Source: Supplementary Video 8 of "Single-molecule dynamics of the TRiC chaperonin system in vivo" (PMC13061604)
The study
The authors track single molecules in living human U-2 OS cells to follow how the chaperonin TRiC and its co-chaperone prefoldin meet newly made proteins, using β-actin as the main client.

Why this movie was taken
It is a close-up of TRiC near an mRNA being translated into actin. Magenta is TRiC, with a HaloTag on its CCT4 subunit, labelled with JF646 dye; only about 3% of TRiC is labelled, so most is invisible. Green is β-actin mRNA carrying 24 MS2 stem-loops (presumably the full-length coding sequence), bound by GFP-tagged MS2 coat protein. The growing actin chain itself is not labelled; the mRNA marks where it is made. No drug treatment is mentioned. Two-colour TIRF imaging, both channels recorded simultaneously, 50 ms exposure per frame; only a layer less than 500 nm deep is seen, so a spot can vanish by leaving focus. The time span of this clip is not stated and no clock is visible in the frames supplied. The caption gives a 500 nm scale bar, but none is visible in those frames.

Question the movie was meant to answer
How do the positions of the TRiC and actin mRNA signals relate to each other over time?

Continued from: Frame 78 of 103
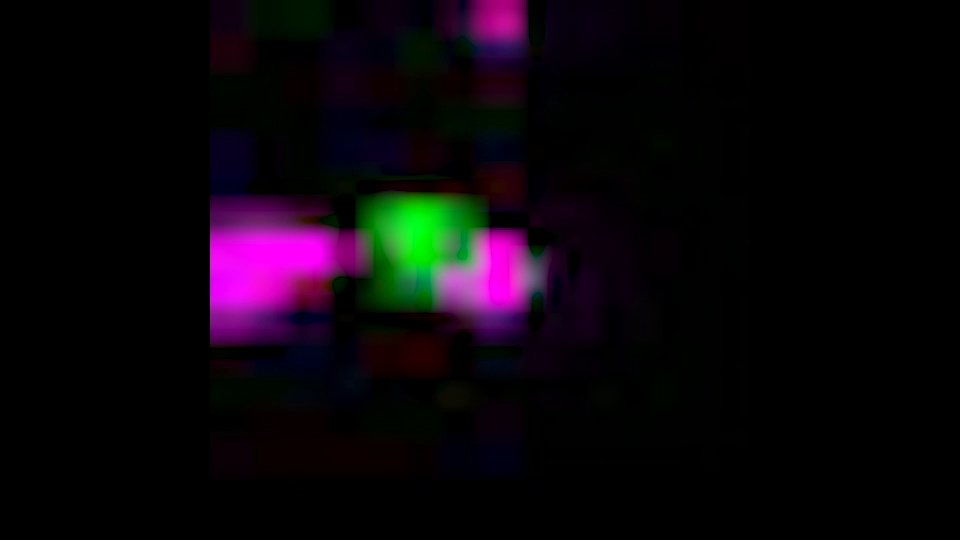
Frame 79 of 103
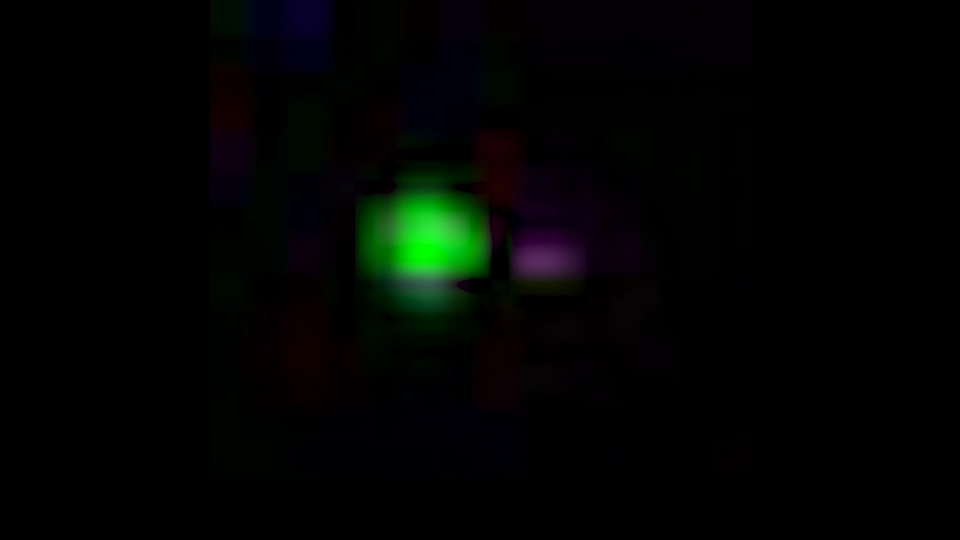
The TRiC visitor opposite the actin mRNA's usual flank is lost in one step, while a CCT4 signal persists on that flank. This again fits transient passers-by around a more confined complex. The strong signal on the far side vanishes without even a trace at the mRNA's edge, so its earlier contact was probably chance proximity; the distant TRiC disappears too. Diffusion out of view or out of the thin illuminated layer explains both most simply, though blinking or bleaching is possible.

The flanking TRiC falls to a weak spot and moves outward by somewhat less than half an mRNA width, reopening a small gap. The mRNA hardly moves and stays strong, so a general loss of focus is unlikely. The close approach one frame earlier was therefore brief: either a resident on a loose tether swung back out, or a visitor that had added to its signal left. Its dimness also fits a complex deeper in the cell or beginning to leave.

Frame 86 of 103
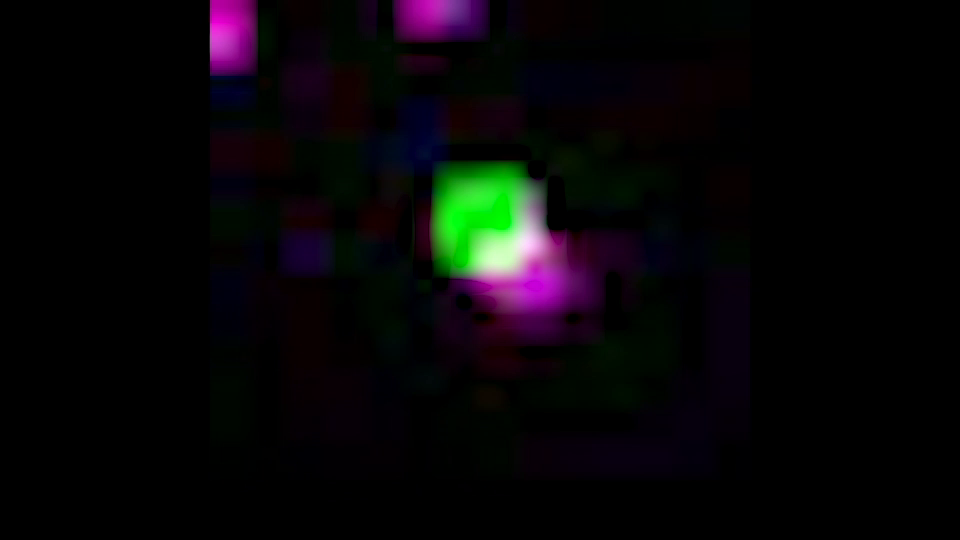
TRiC comes closer to the actin mRNA and overlaps it for much of this interval, so the dim complex I thought might be leaving is better read as still confined here, or quickly replaced. The weak CCT4 spot gives way to a compact, strong one touching the mRNA's corner, which then overlaps the mRNA's adjacent side. A broad CCT4 signal next stands against the usual flank, spreads across nearly the whole mRNA, and narrows to its lower part before ending at the corner between the two sides. Such swings fit a flexible nascent-chain or polysome link, but the breadth also allows fast movement or a second TRiC.

The mRNA moves about half its width over the last few steps, toward the usual flank. During the final two steps TRiC overlaps it and moves the same way, the best hint of joint travel so far. Across the whole interval, however, TRiC's net shift is small, so the mRNA mainly closed the gap. Other TRiCs nearby appear, move or vanish, keeping exchange plausible.

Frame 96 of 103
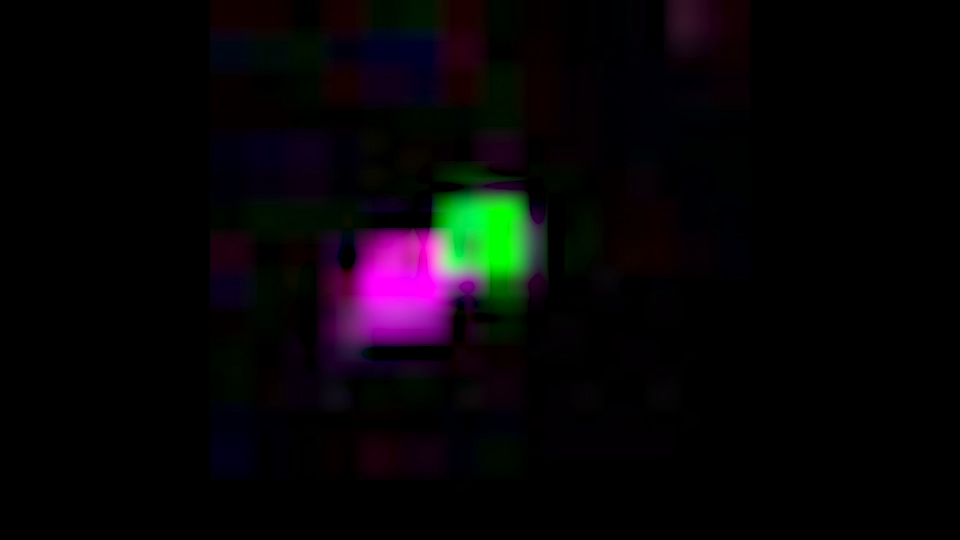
TRiC drops off the actin mRNA's corner, touches its usual flank once more, and CCT4 signal then builds up at the opposite corner, so this interval fits exchange or loose confinement near a translation site better than one fixed attachment. The overlapping TRiC is nearly lost in one step while the mRNA stays clear, making a shared loss of focus unlikely there. One exposure later a compact CCT4 signal touches the usual flank. It then weakens along the mRNA's lower edge and stands off as a dim spot beyond the far corner. As that spot fades further, the mRNA loses about half its own signal, so both may briefly have moved deeper. CCT4 next overlaps the mRNA's lower half strongly and ends as a broad, strong signal touching the far corner.

That sequence could be one complex swinging around the mRNA on a long, flexible nascent-chain or polysome link while changing depth. The late, abrupt brightening could equally be a new TRiC arriving, and its breadth allows two complexes or rapid motion.

The mRNA barely moves although the CCT4 signal ends more than an mRNA width from where it began, so the joint travel hinted at last time is not supported.

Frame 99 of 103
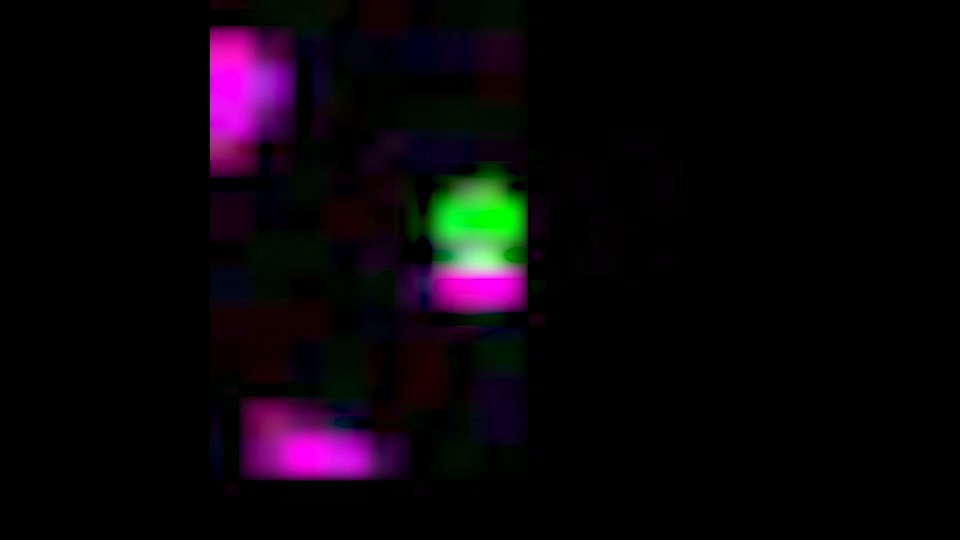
TRiC closes onto the actin mRNA again while other labelled complexes appear and shift farther off, which favours brief retention at a translation site but does not rule out exchange. The broad CCT4 signal at the mRNA's corner is replaced by a compact one strongly overlapping its lower edge, and a second TRiC appears nearly two mRNA widths from where the broad signal lay. This fits two complexes blurred together that then parted, one toward the mRNA and one away. A single TRiC swinging in on a flexible nascent chain or polysome, plus an unrelated arrival, works as well.

In the last step the TRiC on the mRNA stays strong but backs off slightly, so the overlap shrinks while the mRNA barely moves. The distant TRiC slides sideways, and a third appears at the edge of the view. The overlap lasts two exposures, about 0.1 s, although CCT4 signal touched the mRNA in the exposure before as well. With three labelled complexes nearby, chance overlap remains possible.

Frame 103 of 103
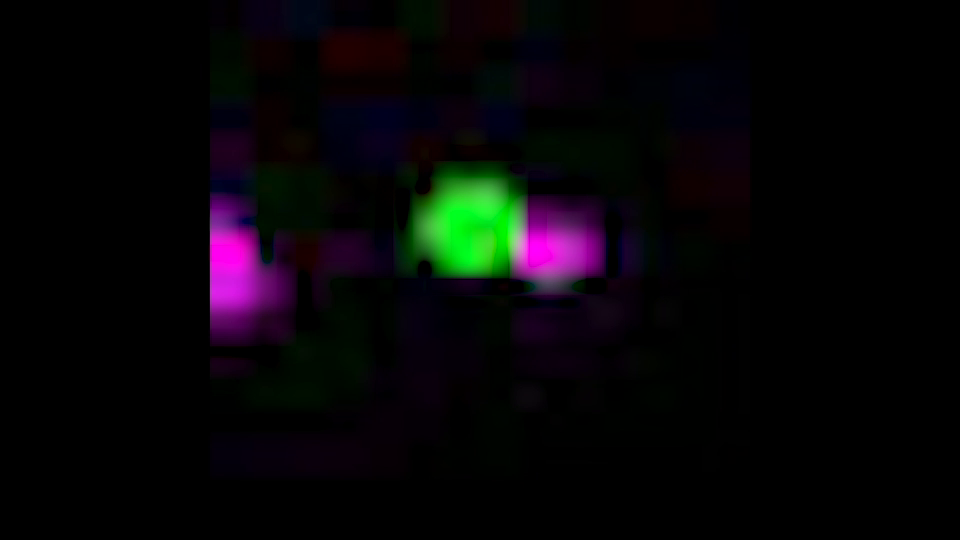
TRiC slips from the actin mRNA's lower edge and CCT4 signal ends strong against an adjacent side, so the movie closes on the pattern seen throughout: TRiC recurs around this mRNA, presumably a translation site, without holding a fixed position. The strong overlap dims toward the lower corner, leaves only a trace, and gives way to a compact TRiC touching the mRNA. Paling along that side beforehand may be CCT4 already overlapping the mRNA, which would fit one complex swinging round on a flexible nascent chain or polysome. A second TRiC replacing the first fits as well.

Of the other labelled complexes, one disappears at once, but the other persists and slides along the edge of the view through every exposure here, so lingering alone is not proof of binding to this mRNA.

The mRNA wanders only slightly. Overall, the movie supports repeated proximity and probably loose retention, but cannot establish a continuous tether, sustained joint travel or actin folding.

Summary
TRiC is a two-ringed, ATP-driven chaperonin that actin needs in order to fold. Other work shows that it can engage actin during translation, so nascent chains should hold it near the mRNA. Here the mRNA was unclear in frame 1 but had brightened beside TRiC by frame 8. After that it drifted slowly, by somewhat more than its own spot width out and back, while CCT4 signal came and went around it. TRiC lingered, shifted and faded through frames 19–39, drifted off, returned, and was lost by frame 48. From about frame 51 to 88 some CCT4 signal was seen on or beside the mRNA in every exposure, mainly on one flank in frames 55–79, with small gaps, overlaps and changes in brightness. Clear absences lasted only one or two exposures. Other labelled complexes mostly passed quickly, though one moved slowly past in frames 61–68. By frame 103, TRiC had overlapped the mRNA, appeared at different corners and ended touching its side. One frame in five is a repeat, leaving 82 exposures. At 50 ms each the clip lasts about 4.1 s and the longest association about 1.5 s; a companion movie with a clock and the same repeats runs at that rate.

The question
The movie answers the question partly. TRiC and the actin mRNA are repeatedly close, from touching or overlapping to more than one mRNA width apart, but they do not stay superimposed. Frames 51–88 show the association best. Frames 39–48 show separation, return and loss; frames 88–103 show changing positions. Joint movement is only hinted at, around frames 70 and 86. Over the whole movie their steps are not detectably correlated, but the mRNA's steps are too small for a strong test. Probable loose retention near nascent chains is my reading. A review of this study reports that TRiC often stayed close to polysomes while actin cycled on and off it, and that its authors proposed low-affinity contacts with polysomes or other chaperones (PMC13571230). Exchange of complexes, dye blinking, movement in depth and chance encounters remain possible, and translation itself is unseen.

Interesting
First, TRiC favours one side of the mRNA. Two neighbouring directions each hold CCT4 signal in about 43% of exposures, the other six in at most 13%. Nascent chains may lie to one side of the MS2 loops on an extended polysome. Confidence is low. A constant channel offset is not obvious, since the two signals coincide on average in the wide-field TRiC and actin-mRNA movie, but it is not excluded for this clip. Bead calibration, a nascent-chain tag and puromycin, which releases nascent chains, would test this.

Second, CCT4 signal dims and recovers while the mRNA stays bright (compare 69 with 79). This could reflect several short TRiC visits to one translation site, or blinking, since gaps last 0.1 s or less. I am confident of the fluctuation but not its cause. At frame 94 both signals dim together, as a shift in depth would cause. Blinking controls, 3D tracking and two-dye TRiC labelling could separate exchange from a single resident.

Third, several labelled TRiCs sometimes share this small area despite 3% labelling (56, 99), and two linger away from the mRNA (61–68 and at the end). TRiC may be locally concentrated, or held by other clients or unlabelled mRNAs. In other human cells, closed TRiC forms clusters that polysomes do not appear to organise (PMC11754096). Confidence is low; comparing TRiC density around many actin mRNAs, non-client mRNAs and random positions would test it.

